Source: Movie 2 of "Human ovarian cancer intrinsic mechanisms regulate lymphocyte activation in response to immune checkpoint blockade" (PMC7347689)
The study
The authors built an in vitro tumour-immune co-culture in which human cancer cell lines are grown with unsorted, monocyte-depleted primary lymphocytes from healthy donors, and used it to test antibodies that block PD-1 or PD-L1.

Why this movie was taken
It is one of a pair following cancer cells live in the co-culture, with either a PD-1 blocking antibody or the matching isotype control antibody (10 µg/ml). Neither the caption nor the frames say which treatment is in this file, so that is unsure. The cancer cells are the human breast cancer line MDA-MB-231 expressing GFP (green); the lymphocytes do not carry GFP. Single panel, green over a grey transmitted-light image, from an IncuCyte live-cell imager. The printed clock runs from day 0, 0:00 to day 6, 16:08, with about 41 distinct frames, so roughly 4 h apart. Scale bar 400 µm.

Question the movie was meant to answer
How do the number, shape and spread of the GFP-expressing cancer cells change over about six days with primary human lymphocytes under this antibody treatment?

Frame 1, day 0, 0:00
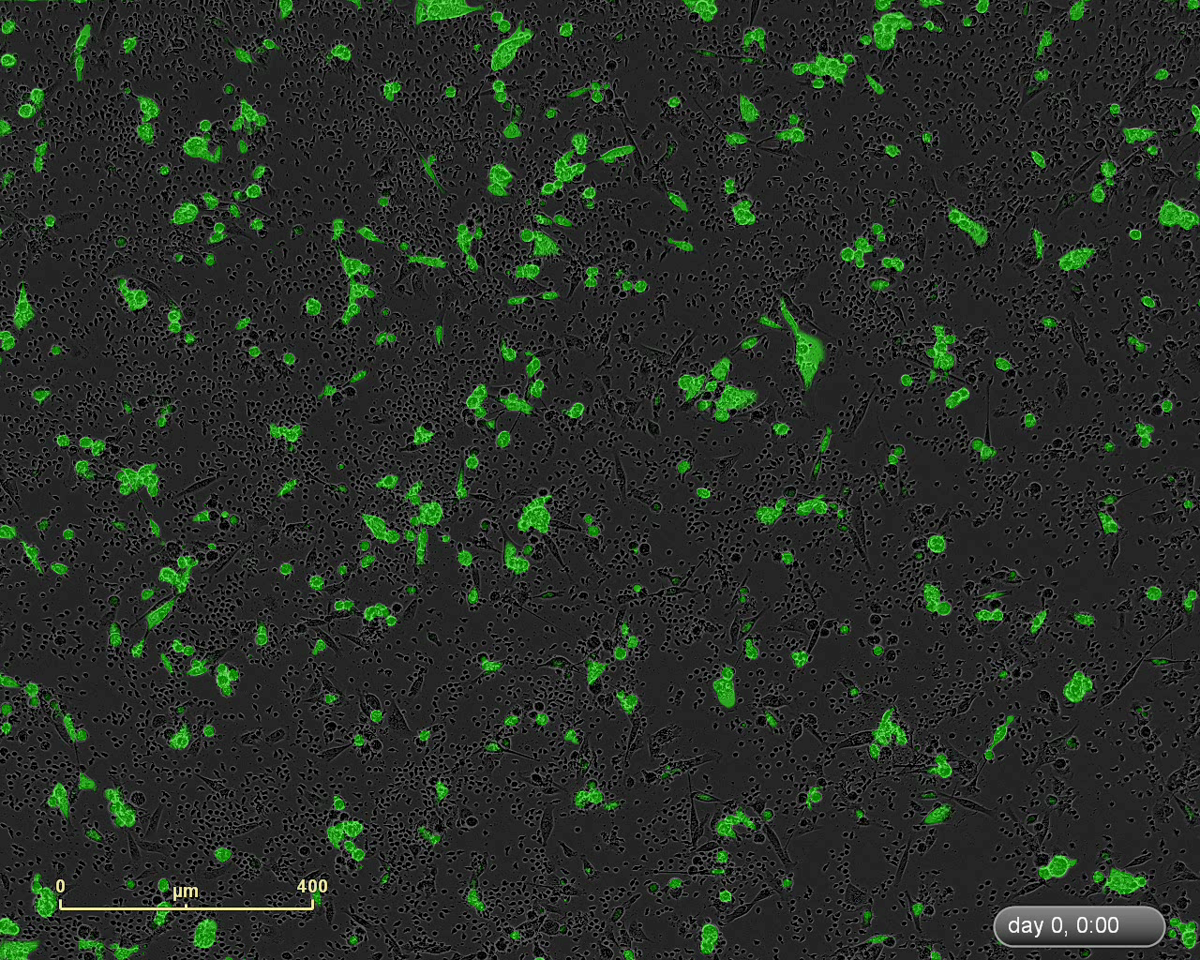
Two human cell populations share this dish and are at the start of a contest between growth and immune attack. The GFP-expressing cells are MDA-MB-231, a motile, mesenchymal-like breast cancer line known from other work to carry abundant PD-L1. The thousands of small, unlabelled round cells between them, under about 10 µm across, fit the donor lymphocytes. Because donor and tumour are unrelated, T cells can recognise foreign HLA, while NK cells may kill without prior activation. Activated T cells raise PD-1, and PD-L1 binding then dampens their receptor signalling. A PD-1 blocking antibody should lift that brake and an isotype control should not, but which one is present here is unknown.

At this point the tumour cells are sparse and far from confluent, singly or in small clusters. Some are spread into spindles, and many are rounded, which could mean incomplete attachment, mitosis or injury; one frame cannot separate these. The lymphocytes lie mostly dispersed, denser in some regions, without the large clumps that activated, dividing T cells often form, so no strong response is evident yet. Larger spindle cells without visible GFP also lie among them, probably dim or GFP-negative tumour cells or another adherent type, so GFP may undercount the tumour.

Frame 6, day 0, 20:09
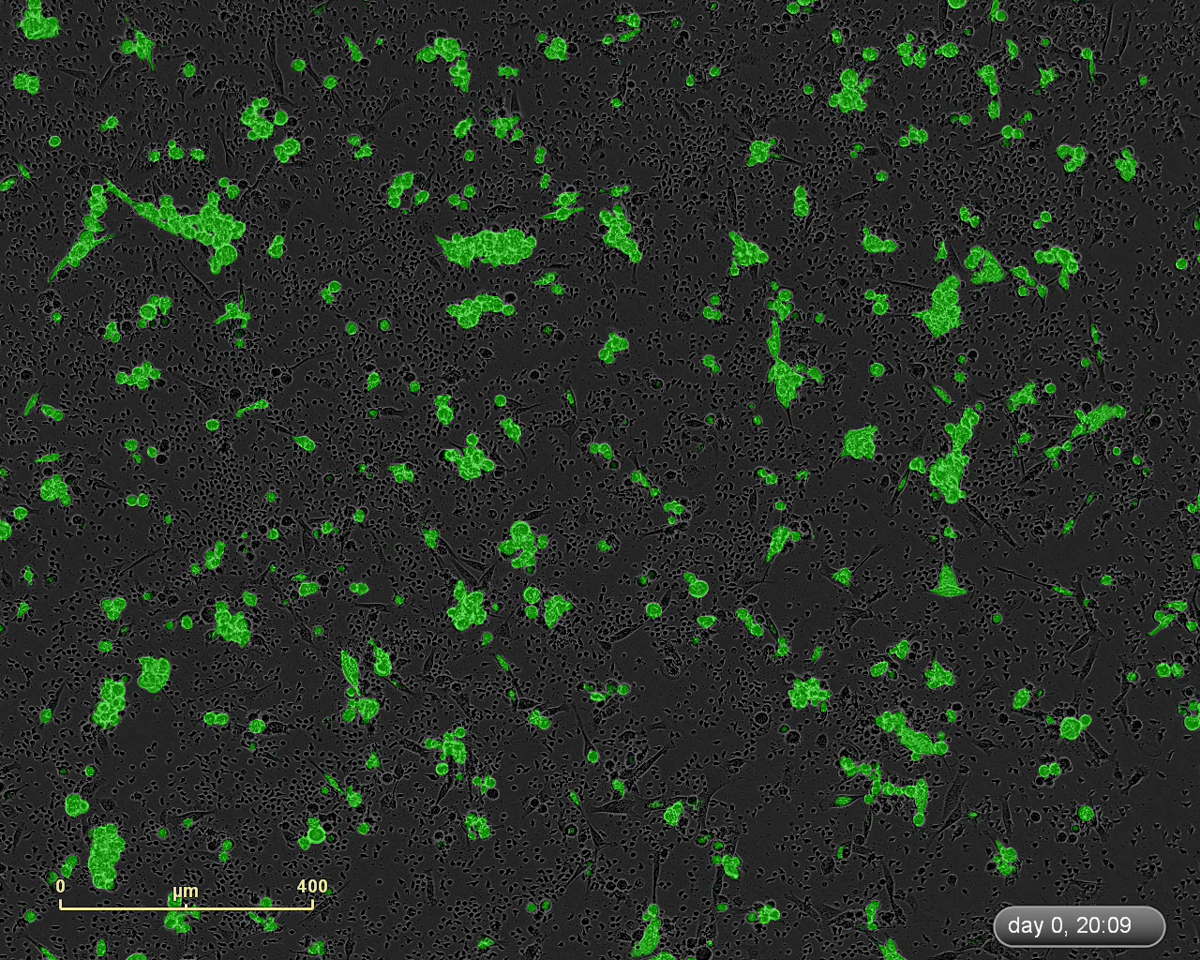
The tumour cells are gathering into multicellular groups rather than spreading into a sheet or visibly collapsing. Small clusters and scattered cells predominate through about 8 h, then larger groups appear from about 12 h. By 20 h several tightly packed aggregates of rounded GFP-positive cells, some 150–200 µm long, stand among wider gaps, and one clump with a long, stretched arm reaches about 320 µm. Motile cells meeting and sticking probably contribute, but GFP-covered area is also up by about a fifth, so daughters that stay together probably add to the groups; cells cannot be traced across 4 h steps to weigh the two. MDA-MB-231 lacks classical cadherins such as E-cadherin in other work (PMC2656544), so persistent rounding and clumping may reflect weak grip on the substrate, other adhesion molecules or stress from the lymphocytes.

The lymphocytes remain mostly single and dispersed, without large proliferative clumps or swarming onto the tumour clusters. Some may be touching tumour cells, but widespread killing is not evident. This fits a lag before any T-cell response, and says nothing yet about PD-1 blockade.

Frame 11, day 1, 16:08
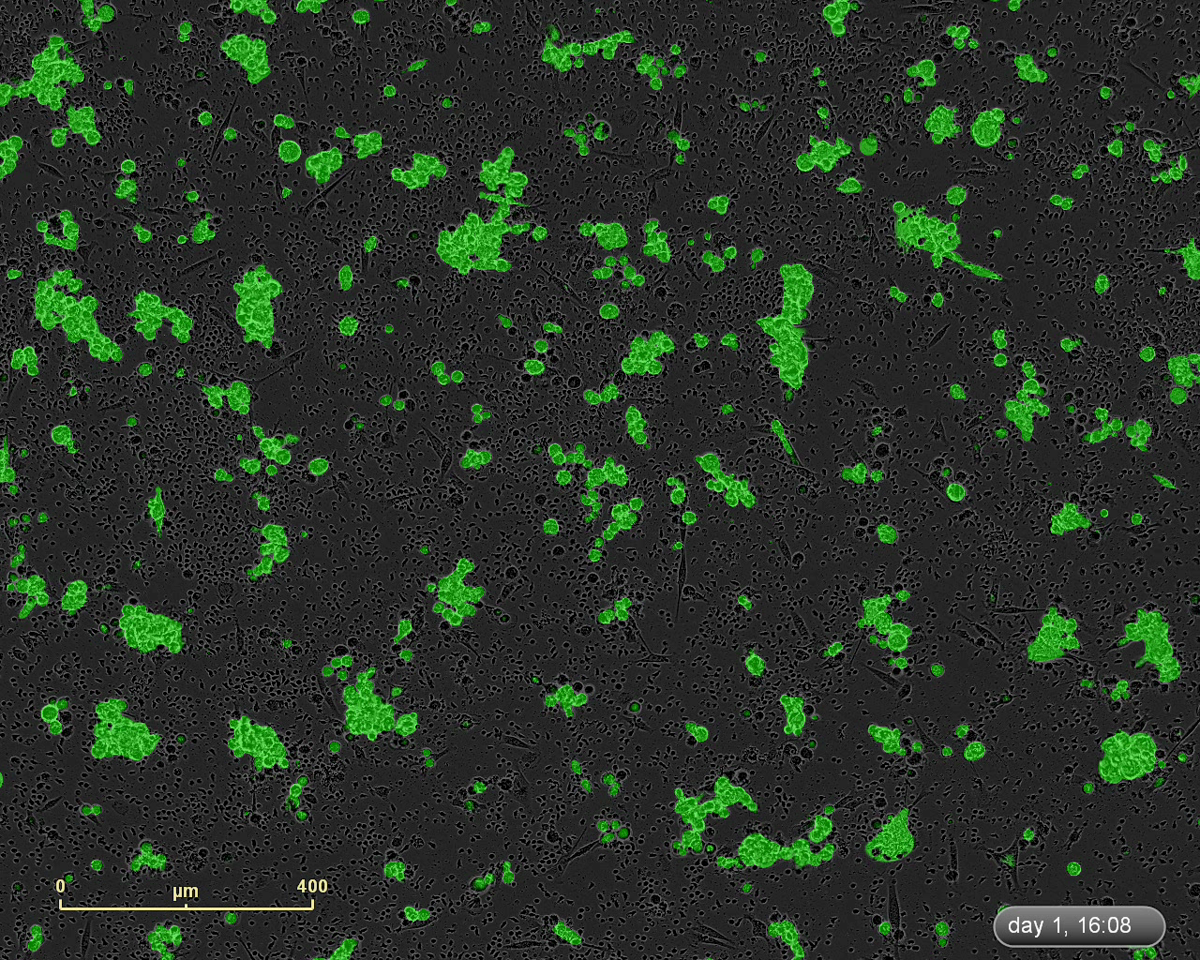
The tumour population is growing as it consolidates, with more of its cells now in compact clumps of rounded, GFP-positive cells and fewer as loose singles or spindles. GFP-covered area has risen by about a third over the 20 h and now stands some 60% above the start. Because rounding and stacking shrink the area each cell covers, that is good evidence of net tumour growth, with division outpacing any loss. Merging acts alongside it: most compact clumps are still no longer than about 200 µm, but more of them are large. Clumps cannot be followed between frames to weigh the two. GFP-negative spindle cells remain flattened nearby, so the surface does support spreading; this weakens poor substrate as the sole reason for the rounding and points to something about the GFP-positive cells themselves, perhaps stress or strong cell-cell adhesion.

The lymphocytes stay small and mostly single, without large activation clumps or massing on tumour. In other allogeneic cultures, T-cell expansion usually takes several days, so this quiet is expected under either antibody. Clumping could also shield inner tumour cells from contact.

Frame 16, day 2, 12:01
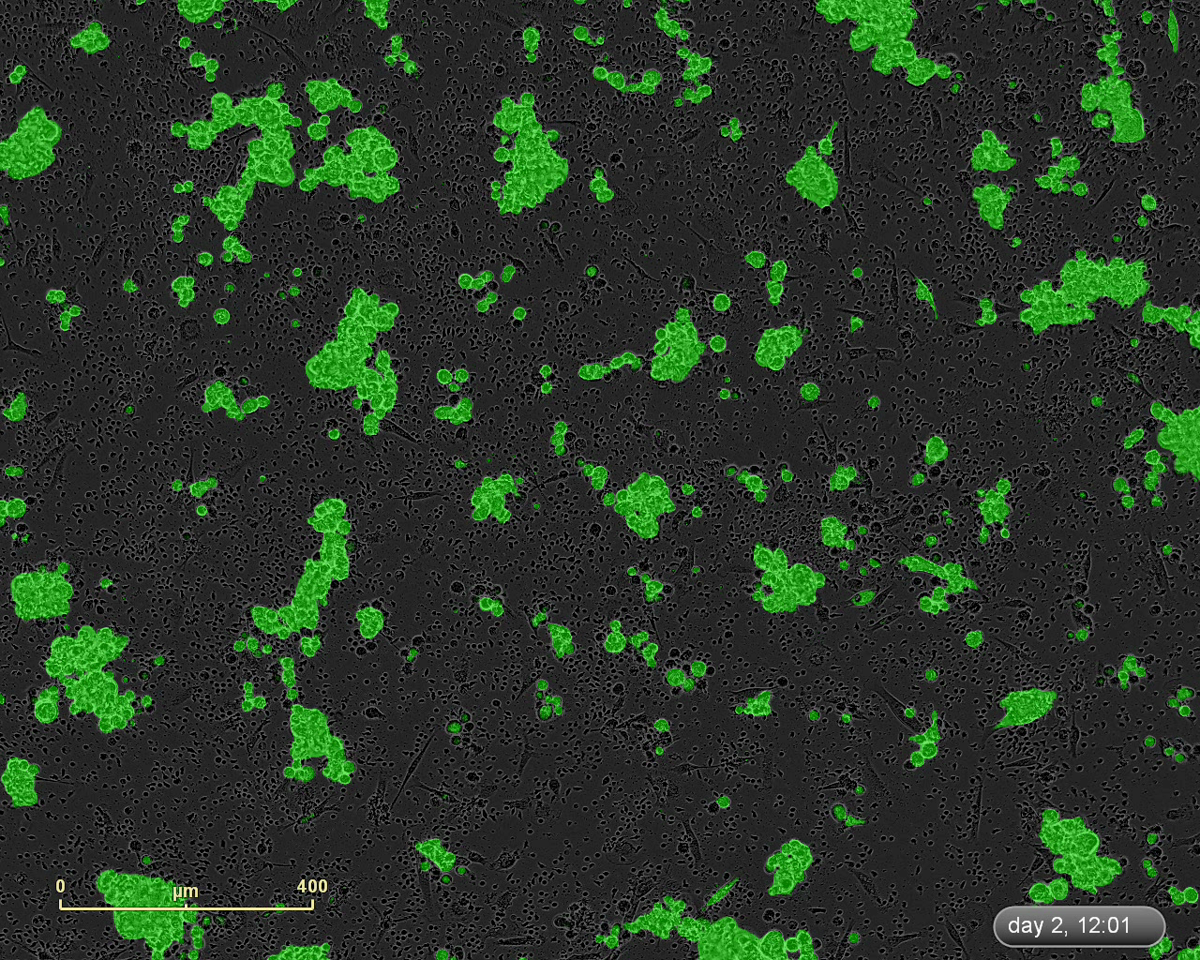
The GFP-positive tumour cells keep coalescing, now with clumps joining clumps as well as single cells joining groups. The longest aggregates have passed the earlier limit of about 200 µm and reach roughly 230–300 µm, while smaller groups and singles thin out and the gaps widen. Many large aggregates have lobes, bent arms or chains of rounded cells, as expected if separate clusters have recently stuck together and not yet compacted. Clump positions differ widely between 4 h frames, so many are probably loosely attached and mobile, which would help them meet.

The tumour is also still growing: GFP-covered area has gained another quarter since day 1, 16:08 and is now about twice its starting value, so division is outpacing loss. Stacking makes area an underestimate rather than a true count. The aggregates keep GFP throughout, without obvious fragmentation, although scattered dim specks could be a few dying cells.

The lymphocytes remain small and dispersed, without large proliferative clumps or clear massing on tumour. At two and a half days, any attack is not yet outpacing tumour growth, whichever antibody is present.

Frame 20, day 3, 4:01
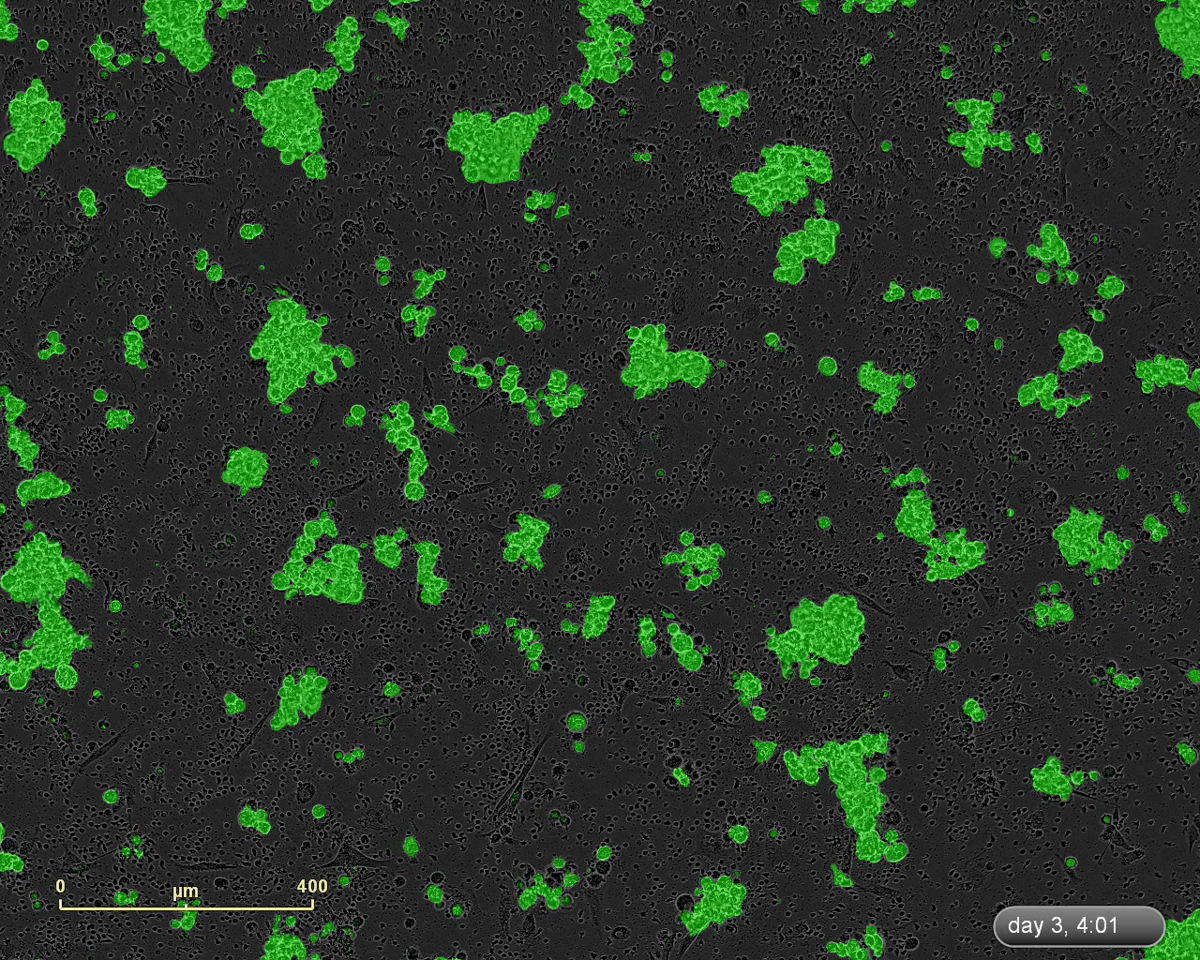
The tumour aggregates are now mostly compacting and rearranging rather than getting larger. The bent arms and chains of half a day earlier have partly drawn in, so the longest groups span about 200–250 µm instead of up to 300. Two large aggregates can be tentatively followed, so the earlier view that none could be was too strict. Both pass from elongated to blockier shapes, and one ends with a smooth margin and blurred cell borders. Adhesion and cortical tension probably pull the cells together, as in tumour spheroids. Other chains appear and vanish within 4–8 h, suggesting that some contacts are weak.

GFP-covered area shows no clear rise. This could mean slowed division, cell loss balancing division, or cells stacking out of view; area cannot separate them. GFP persists in the clumps, without widespread fragmentation.

The lymphocytes remain mostly dispersed, without large proliferative clumps or obvious massing on tumour, so the plateau cannot be credited to immune killing or to either antibody.

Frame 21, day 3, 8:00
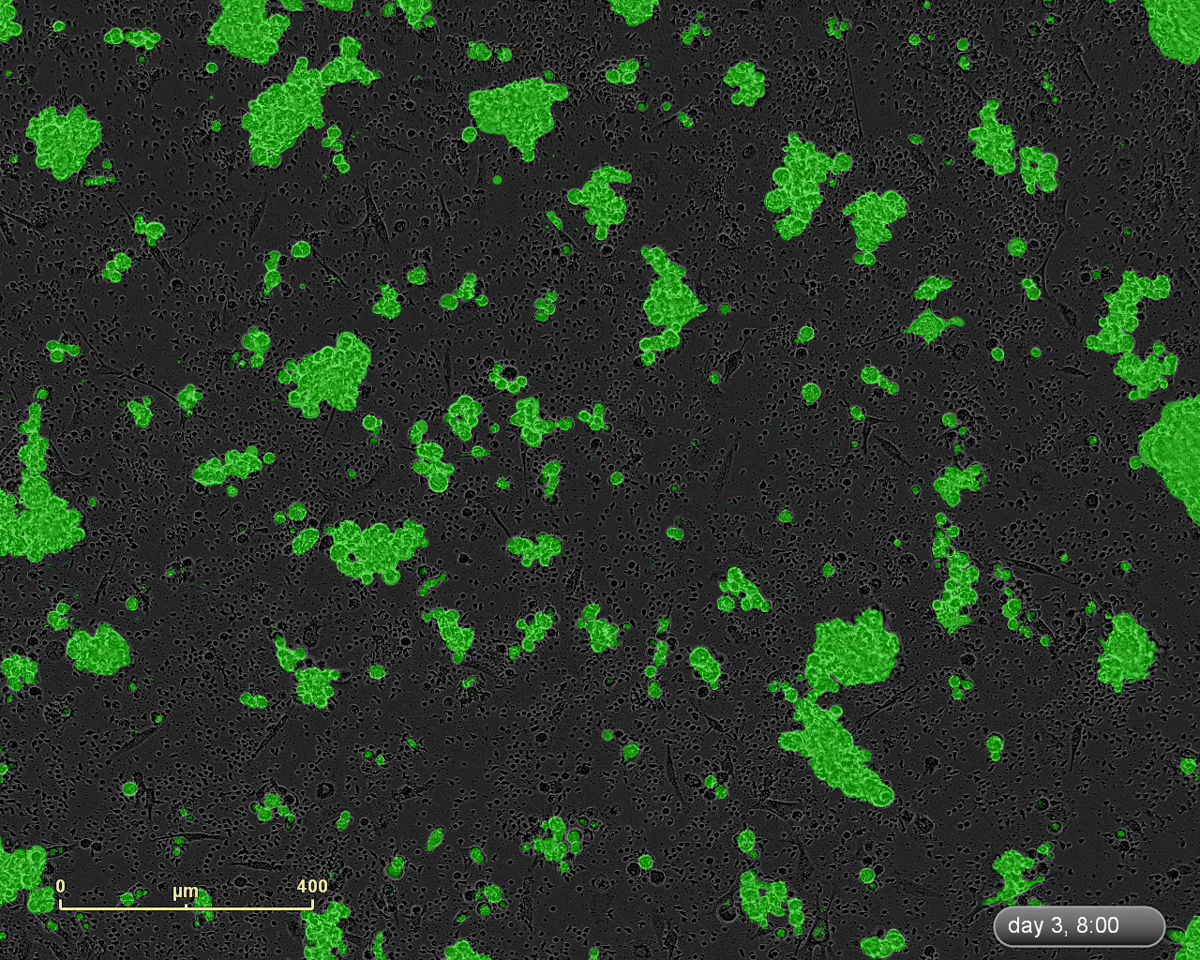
The tumour aggregates keep rounding up, while looser groups are still making and breaking contacts. A large aggregate that had a ragged side lobe now has a more compact outline, and the probable T-shaped chain beside it has drawn in its crossbar to become a bar up to about 260 µm long, tied to the aggregate by a bridge only about one cell wide. Cell-cell adhesion and cortical tension probably drive this; whether so thin a bridge leads to a merger is open. Elsewhere cells still sit in open, beaded chains, so compaction is uneven.

One small GFP-positive group looks flattened with pointed extensions, suggesting that some tumour cells can still grip the surface. This weakens a general loss of spreading ability as the cause of rounding.

A large smooth mass now extends well into view at the field's edge; it probably drifted in, so it is not evidence of growth. Lymphocytes remain mostly dispersed, and the large clumps keep GFP without obvious fragmentation, so effective killing is still not evident.

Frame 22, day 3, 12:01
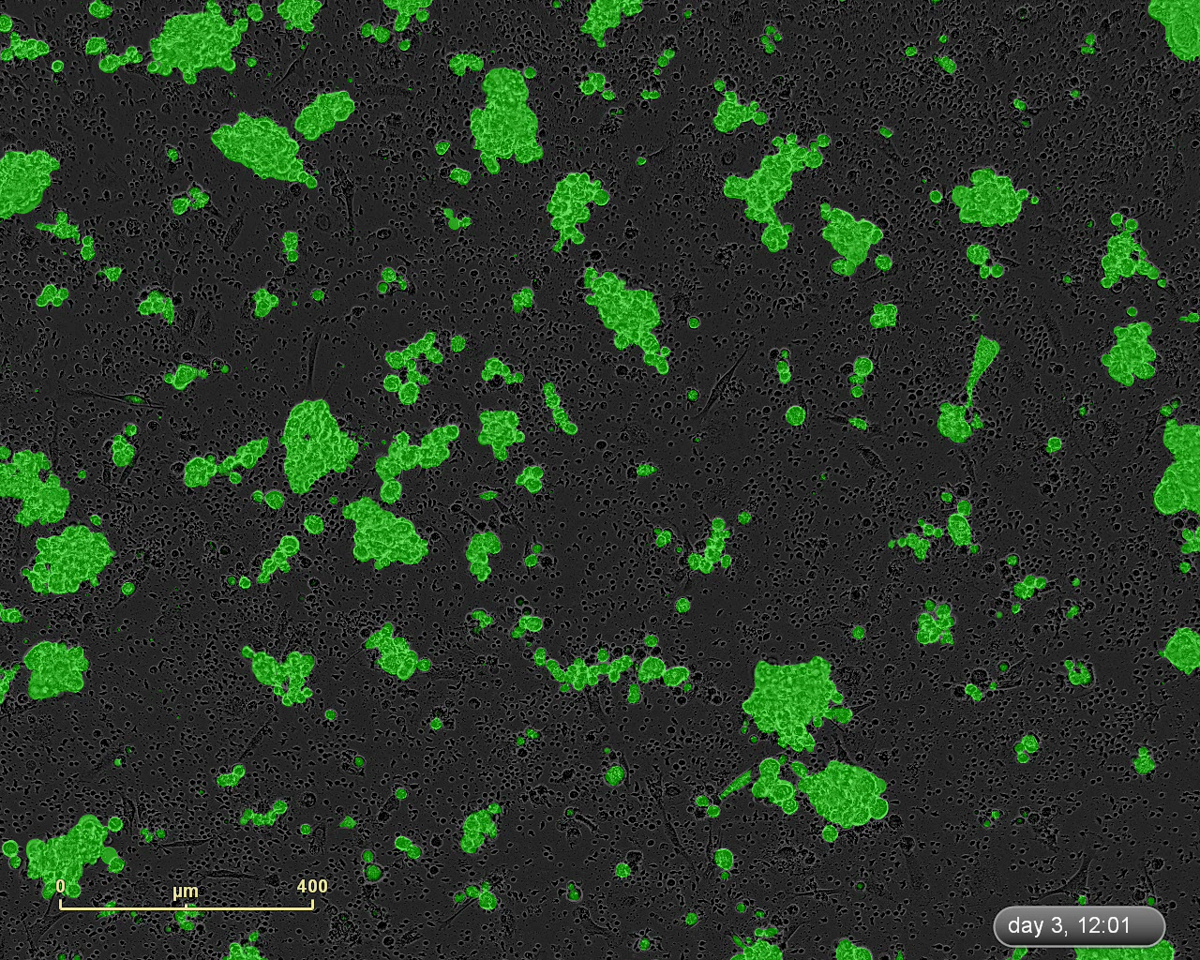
The tumour aggregates are still contracting into rounder masses, but neighbours that meet do not always stay joined. The bar that a thin bridge tied to a large aggregate has probably become the compact mass about 140 µm across beside it; the bridge has parted and the two are now separate, so that contact was too weak to draw them together. Another probable match is the elongated aggregate with a side arm: it now has a smoother body with a detached group alongside, suggesting that tension or drift can break weak contacts.

A few GFP-positive cells still engage the surface or each other under tension. One tapered extension, over 100 µm long, reaches toward a rounded group, and a flattened spindle carries faint GFP at its centre. The latter supports dim tumour cells among the spindles, although overlying GFP-positive material could look similar.

Large aggregates retain GFP without widespread fragmentation, and lymphocytes remain mostly dispersed, so neither effective killing nor an antibody effect is evident.

